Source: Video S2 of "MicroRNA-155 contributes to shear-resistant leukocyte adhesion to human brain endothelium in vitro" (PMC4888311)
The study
The authors grow the human brain endothelial cell line hCMEC/D3 as a monolayer in a flow channel, raise or lower microRNA-155 in it, pass leukocyte cell lines over it under shear mimicking blood flow in venules, and test whether leukocyte adhesion depends on endothelial microRNA-155.

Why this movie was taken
It is a control. The endothelium was transfected with a scrambled pre-miR and received no cytokines. Jurkat cells (human T cell line) are labelled with the dye CMFDA (green, FITC channel); the endothelium is unlabelled. One panel is shown. Cells flow at 0.5 dyn/cm2 for 5 min, then flow is raised to 1.5 dyn/cm2 for 30 s. 10x objective, 40 images per min, recording time 5.5 min, field of view 640 × 480 µm. No clock is printed. Yellow arrowheads were added by the authors; this movie's caption does not explain them.

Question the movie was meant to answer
How do Jurkat cells interact with control, unstimulated endothelium under flow, and how many, if any, are firmly adhered at the end?

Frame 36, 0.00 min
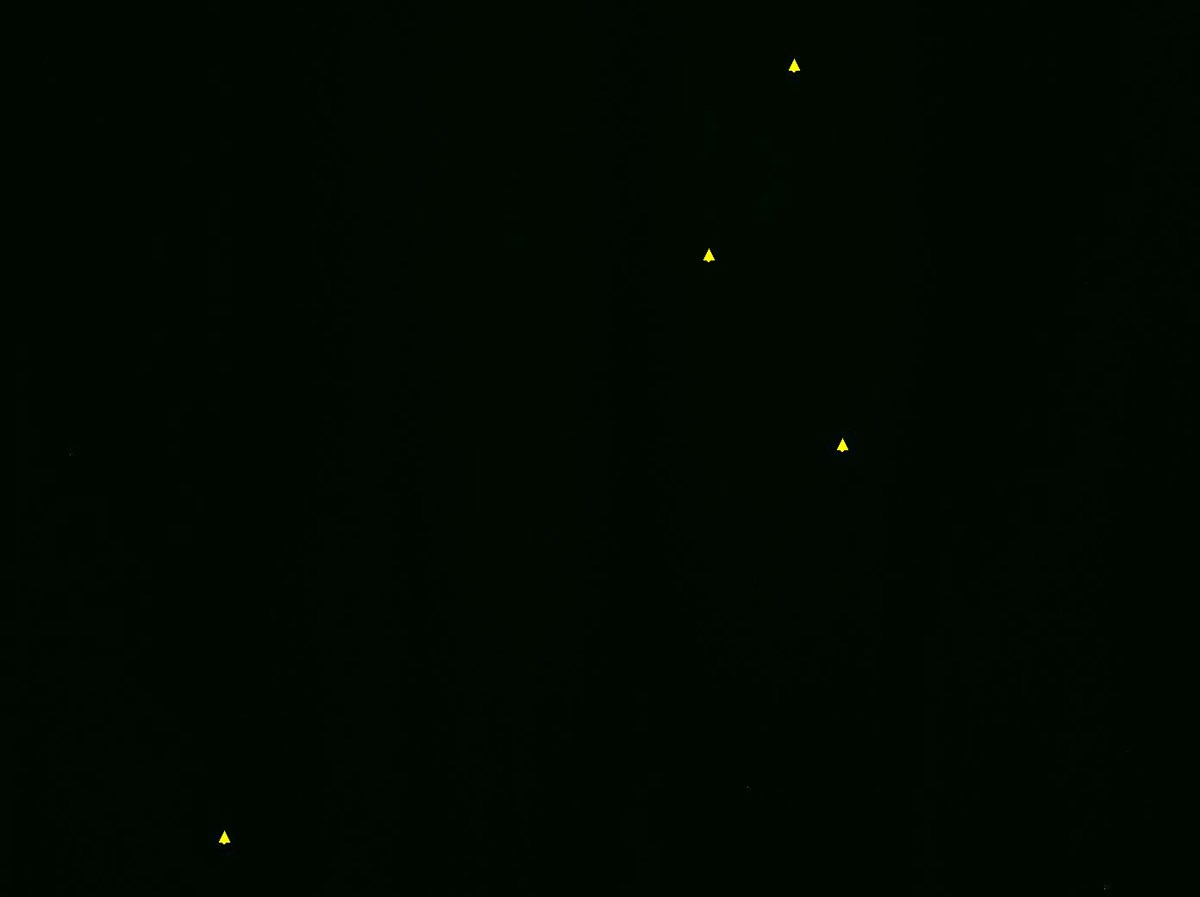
The system is a model of the wall of a brain venule: a monolayer of hCMEC/D3 human endothelial cells lining a flow channel, over which Jurkat T cells are carried by fluid shear. In brain vessels, a passing T cell is first slowed by brief bonds, from selectins or from α4β1 integrin binding VCAM-1. It arrests only if its integrins, α4β1 and LFA-1, reach high affinity and find enough VCAM-1 and ICAM-1. Resting brain endothelial models carry very little VCAM-1 (PMC10204262), but hCMEC/D3 has constitutive ICAM-1, enough to hold activated neutrophils (PMC4409718), so some capture is possible without cytokine. Here the endothelium has had no cytokine and only a scrambled pre-miR, so its microRNA-155 should stay near baseline, and the movie sets the background level of capture. Five minutes at 0.5 dyn/cm2 gives weak bonds time to form; the step to 1.5 dyn/cm2 then tests which of them hold.

At the start, no T cell is convincingly interacting with the endothelium: even after brightening, no cell-sized CMFDA signal appears, only a few specks too small to be Jurkat cells. The endothelium is unlabelled, so its confluence cannot be judged. The authors' four arrowheads point to no visible cell yet; they may mark sites where cells will later stop, which remains to be seen.

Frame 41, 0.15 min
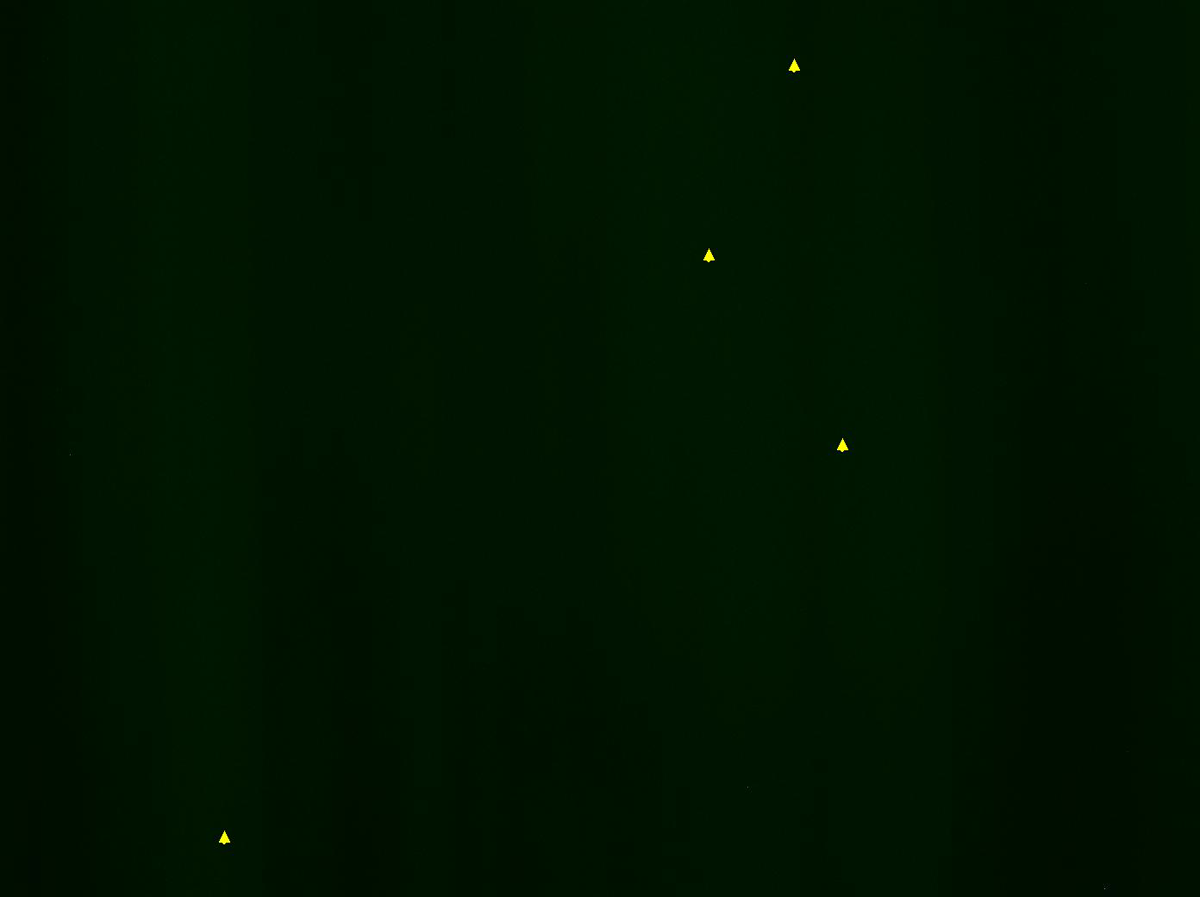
The first Jurkat cells are probably now being carried over the endothelium, without any being captured. Over about nine seconds the CMFDA signal rises across the field and forms diffuse bands along one axis, presumably the flow axis, which change position between images 1.5 s apart. At 0.5 dyn/cm2, a free cell skimming the wall should travel a few hundred micrometres per second, so it could cross most of this field between images and smear into a streak during a long exposure. These bands are several cell diameters wide, suggesting cells well above the focal plane, out of reach of endothelial ligands. Released dye or a change in illumination could add to the overall rise, but would not readily explain shifting bands.

No round, in-focus cell stays in place, at the arrowheads or elsewhere, and the fixed specks are unchanged. This shows delivery, not yet adhesion, and says nothing about how sticky the endothelium is.

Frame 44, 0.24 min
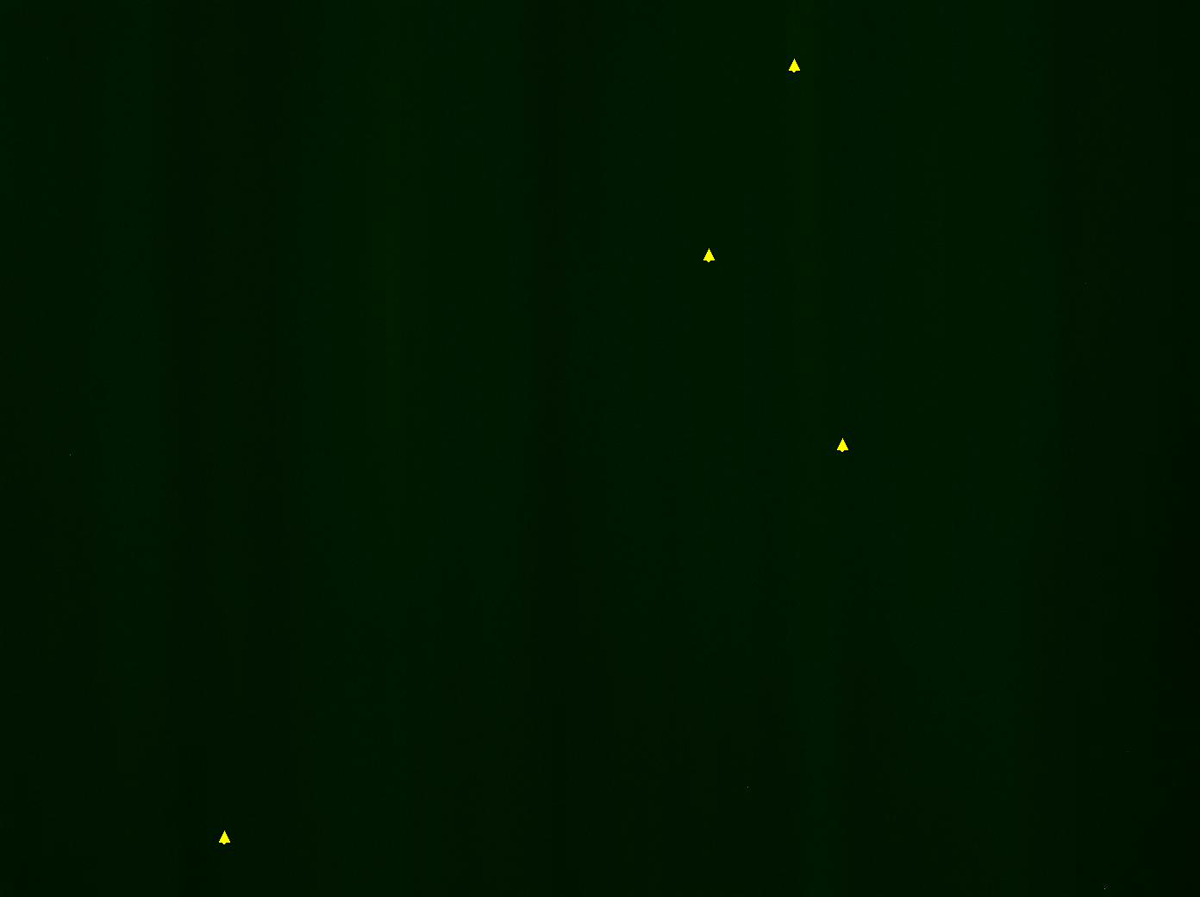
Jurkat cells still appear to be passing over the endothelium without being captured, but some may now be travelling closer to it. The CMFDA bands are rearranged in every image, as expected if each image records different cells in transit. At the end of the interval, the broad haze contains two narrower, brighter streaks, one running past the uppermost arrowhead. They are only slightly wider than a Jurkat cell, so the cells making them are probably nearer the focal plane. Cells of this size settle at several micrometres per second, so gravity is probably bringing some toward the wall, where contact with endothelial ligands becomes possible.

Even these streaks run through much of the field, the mark of cells moving at close to fluid speed rather than rolling or pausing. No cell-sized signal stays in place, and the fixed specks are unchanged. With the wall contacts themselves not yet resolved, the lack of arrest cannot be credited to low VCAM-1 or ICAM-1.

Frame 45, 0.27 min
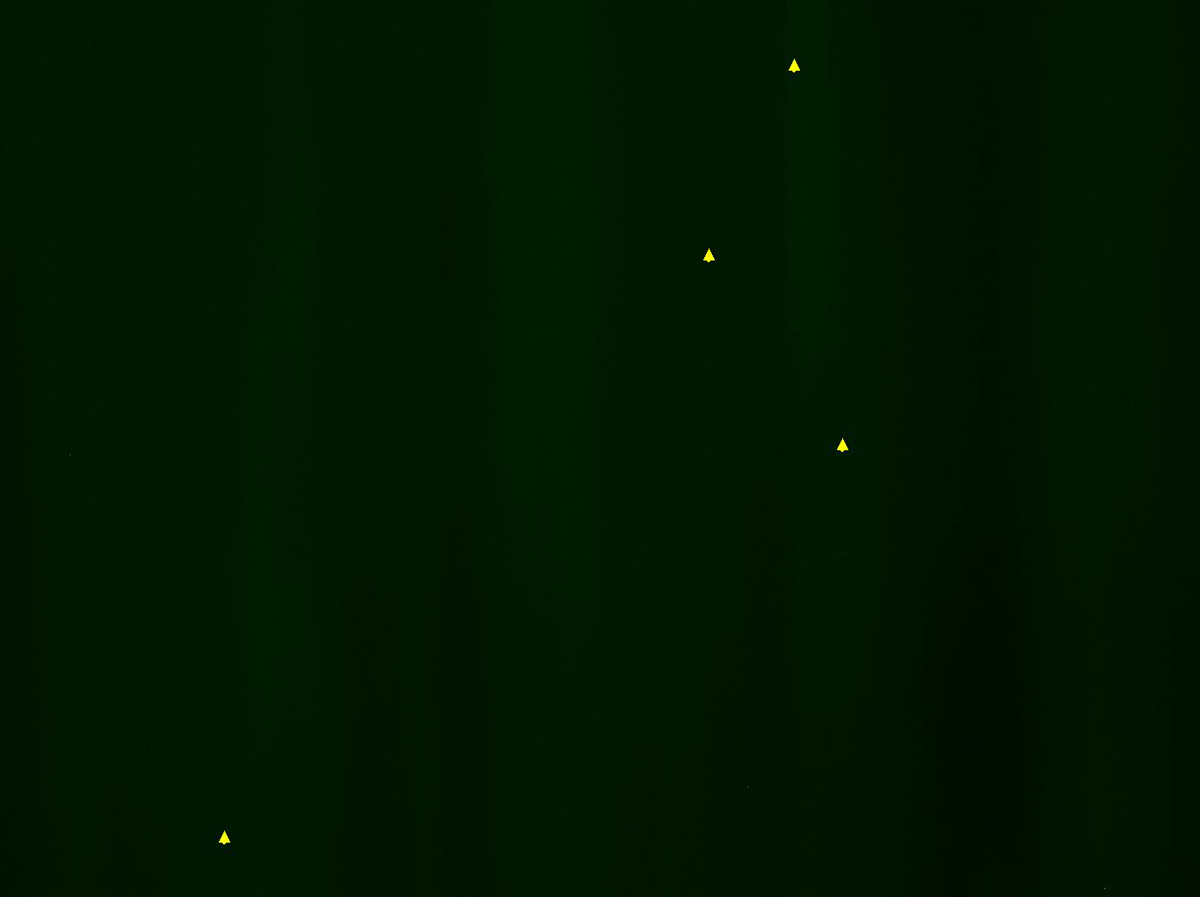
Jurkat cells still appear to be passing over the endothelium without stopping. In the 1.5 s since the last image the CMFDA bands have rearranged again, and a darker gap has opened on one side of the field, where few cells were probably passing at that moment. This fits a fresh set of cells in each image, arriving unevenly across the stream.

The two narrow streaks have not persisted as such. The brightest bands are now about 30 to 50 µm wide, several Jurkat diameters, including one beside the uppermost arrowhead. Their cells are probably well above the focal plane, so my earlier suggestion that cells were coming closer to the wall gains no support here; the narrow streaks may just have been a few lower cells in transit.

No cell-sized signal stays in place at any arrowhead, and the specks are fixed as before, so the endothelium's capacity to capture T cells remains untested.

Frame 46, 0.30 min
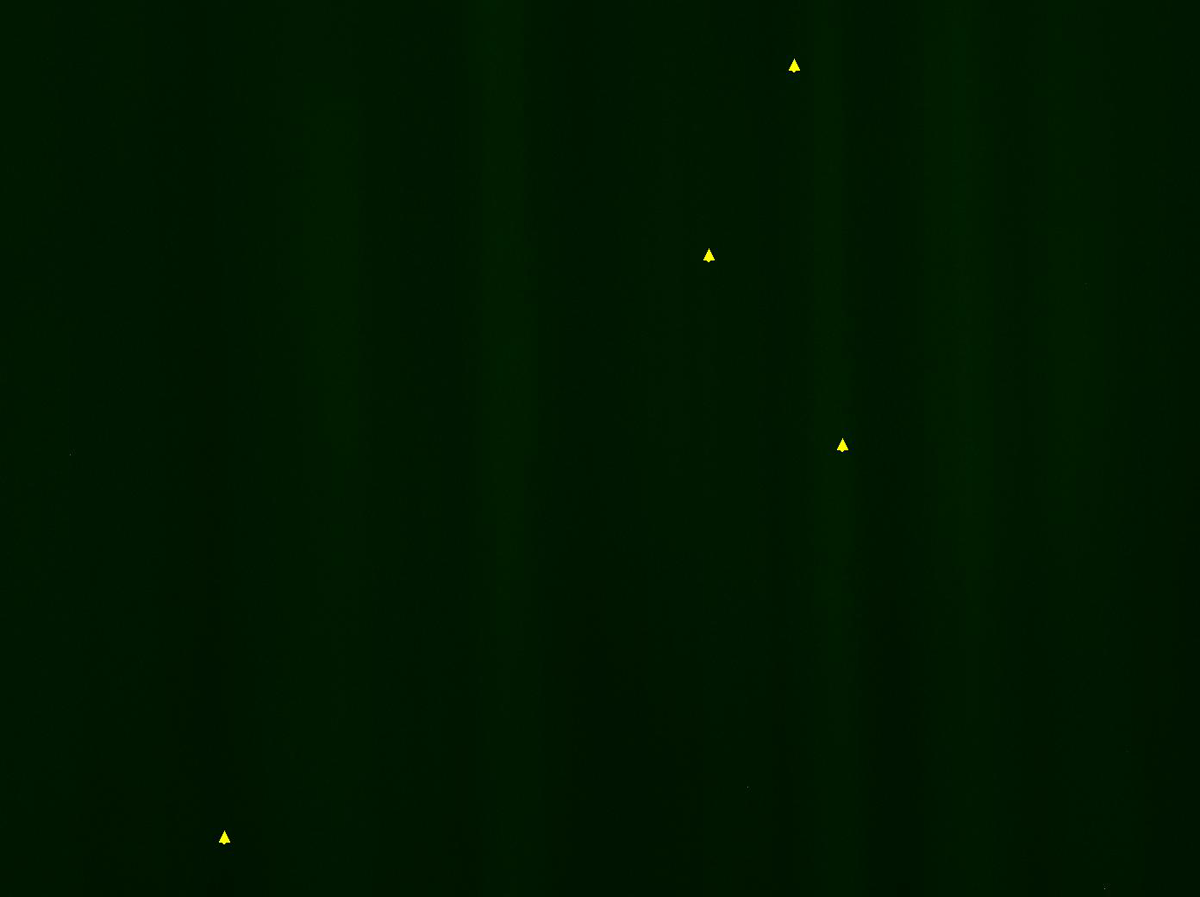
Jurkat cells are still probably being carried over the endothelium without stopping, and the stream now seems to hold several at once. About five separate CMFDA bands cross the field, and one of the brightest lies where the dark gap was 1.5 s ago. That gap was therefore a brief lull in an uneven supply of cells, not a lane they avoid.

The bands are roughly 20 to 35 µm wide, and some fade out within the field after about 200 to 300 µm. This would fit individual cells, still out of focus, smeared along their paths during the exposure. The narrowest passes the third arrowhead unbroken, with no round cell held there. Since band width has varied from image to image, the narrower bands do not show that cells are settling toward the wall.

No cell-sized signal stays in place, so capture by the endothelium has still not been seen, and contact with it cannot be judged.

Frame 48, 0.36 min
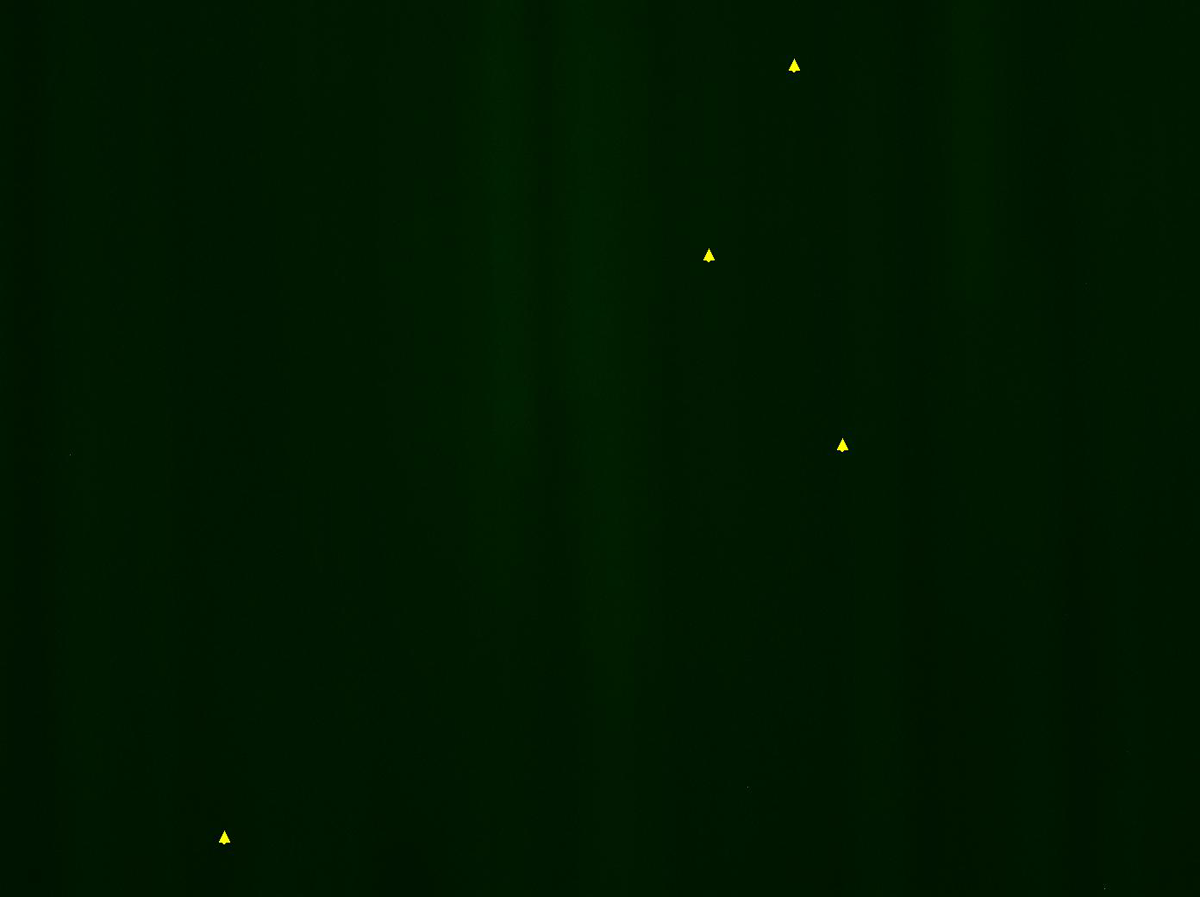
Jurkat cells are probably still streaming over the endothelium without being caught. The CMFDA bands were replaced twice in these 3 s, and two bright ones now run side by side, most likely two or more cells that happened to pass together. One lies on almost the same path as a band seen 3 s ago, but that path was dim in between, so this is probably a new arrival rather than a slowed cell.

Most bands fade toward the same side of the field, so uneven illumination may contribute to the fading I attributed to individual paths. One shorter band ends much more abruptly than its neighbours, which still fits a cell caught partway through its passage.

No round cell is held at any arrowhead. At about 30 to 45 µm wide, the brightest bands still give no evidence of cells at the wall, so endothelial adhesiveness remains untested.

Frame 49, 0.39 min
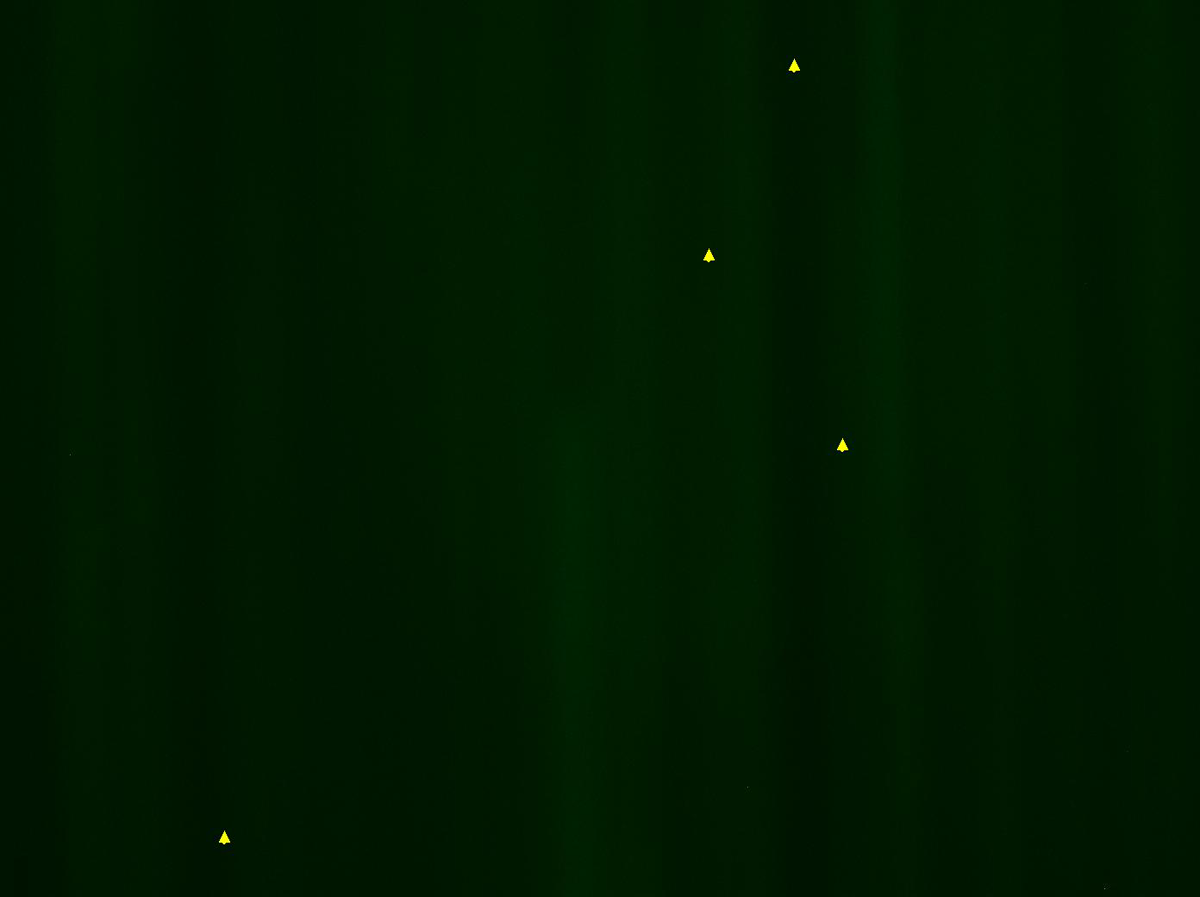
Jurkat cells are probably still passing over the endothelium without being captured, and a new set has replaced the side-by-side pair. In the 1.5 s since the last image, both of those bright CMFDA bands have gone. One new band starts about midway along the field and stays bright to the edge where most earlier bands had faded. This weakens my suggestion that uneven illumination causes the fading: band ends more likely mark where individual cells were when the exposure began or ended. The new band also lies between the old pair's paths rather than continuing either one, so it is probably a different cell, not one slowing on the wall.

Another band passes just beside the third arrowhead, but no round cell is held there or at the other three. The bands remain broad and diffuse, so these cells are probably still above the endothelium, and its adhesiveness remains untested.

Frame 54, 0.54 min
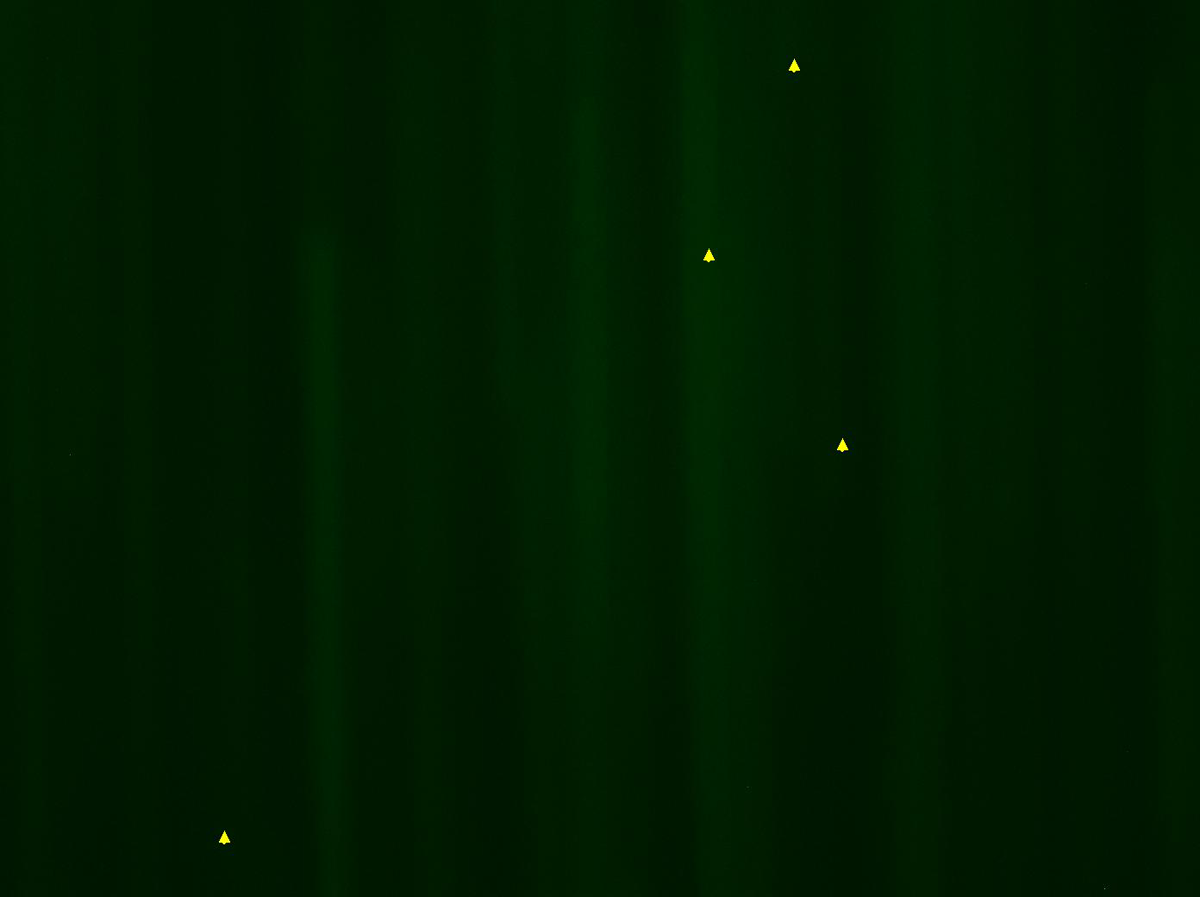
Jurkat cells are probably still passing over the endothelium without being captured, and a few may now be travelling lower in the stream. The CMFDA bands were replaced in each image over these nine seconds. The latest set includes two narrower streaks, roughly 20 µm wide. One begins abruptly within the field and runs out of it; the other brightens and fades within about 250 µm. Fluid slows toward the wall, so a lower cell should leave a streak that is both sharper and shorter, and the second fits on both counts. Similar narrow streaks vanished earlier, however, so this is not evidence of progressive settling.

A band crosses the second arrowhead in the last two images, but it still runs through much of the field, so successive cells on neighbouring paths are likelier than one cell rolling there. No round cell is held at any arrowhead, and endothelial adhesiveness remains untested.

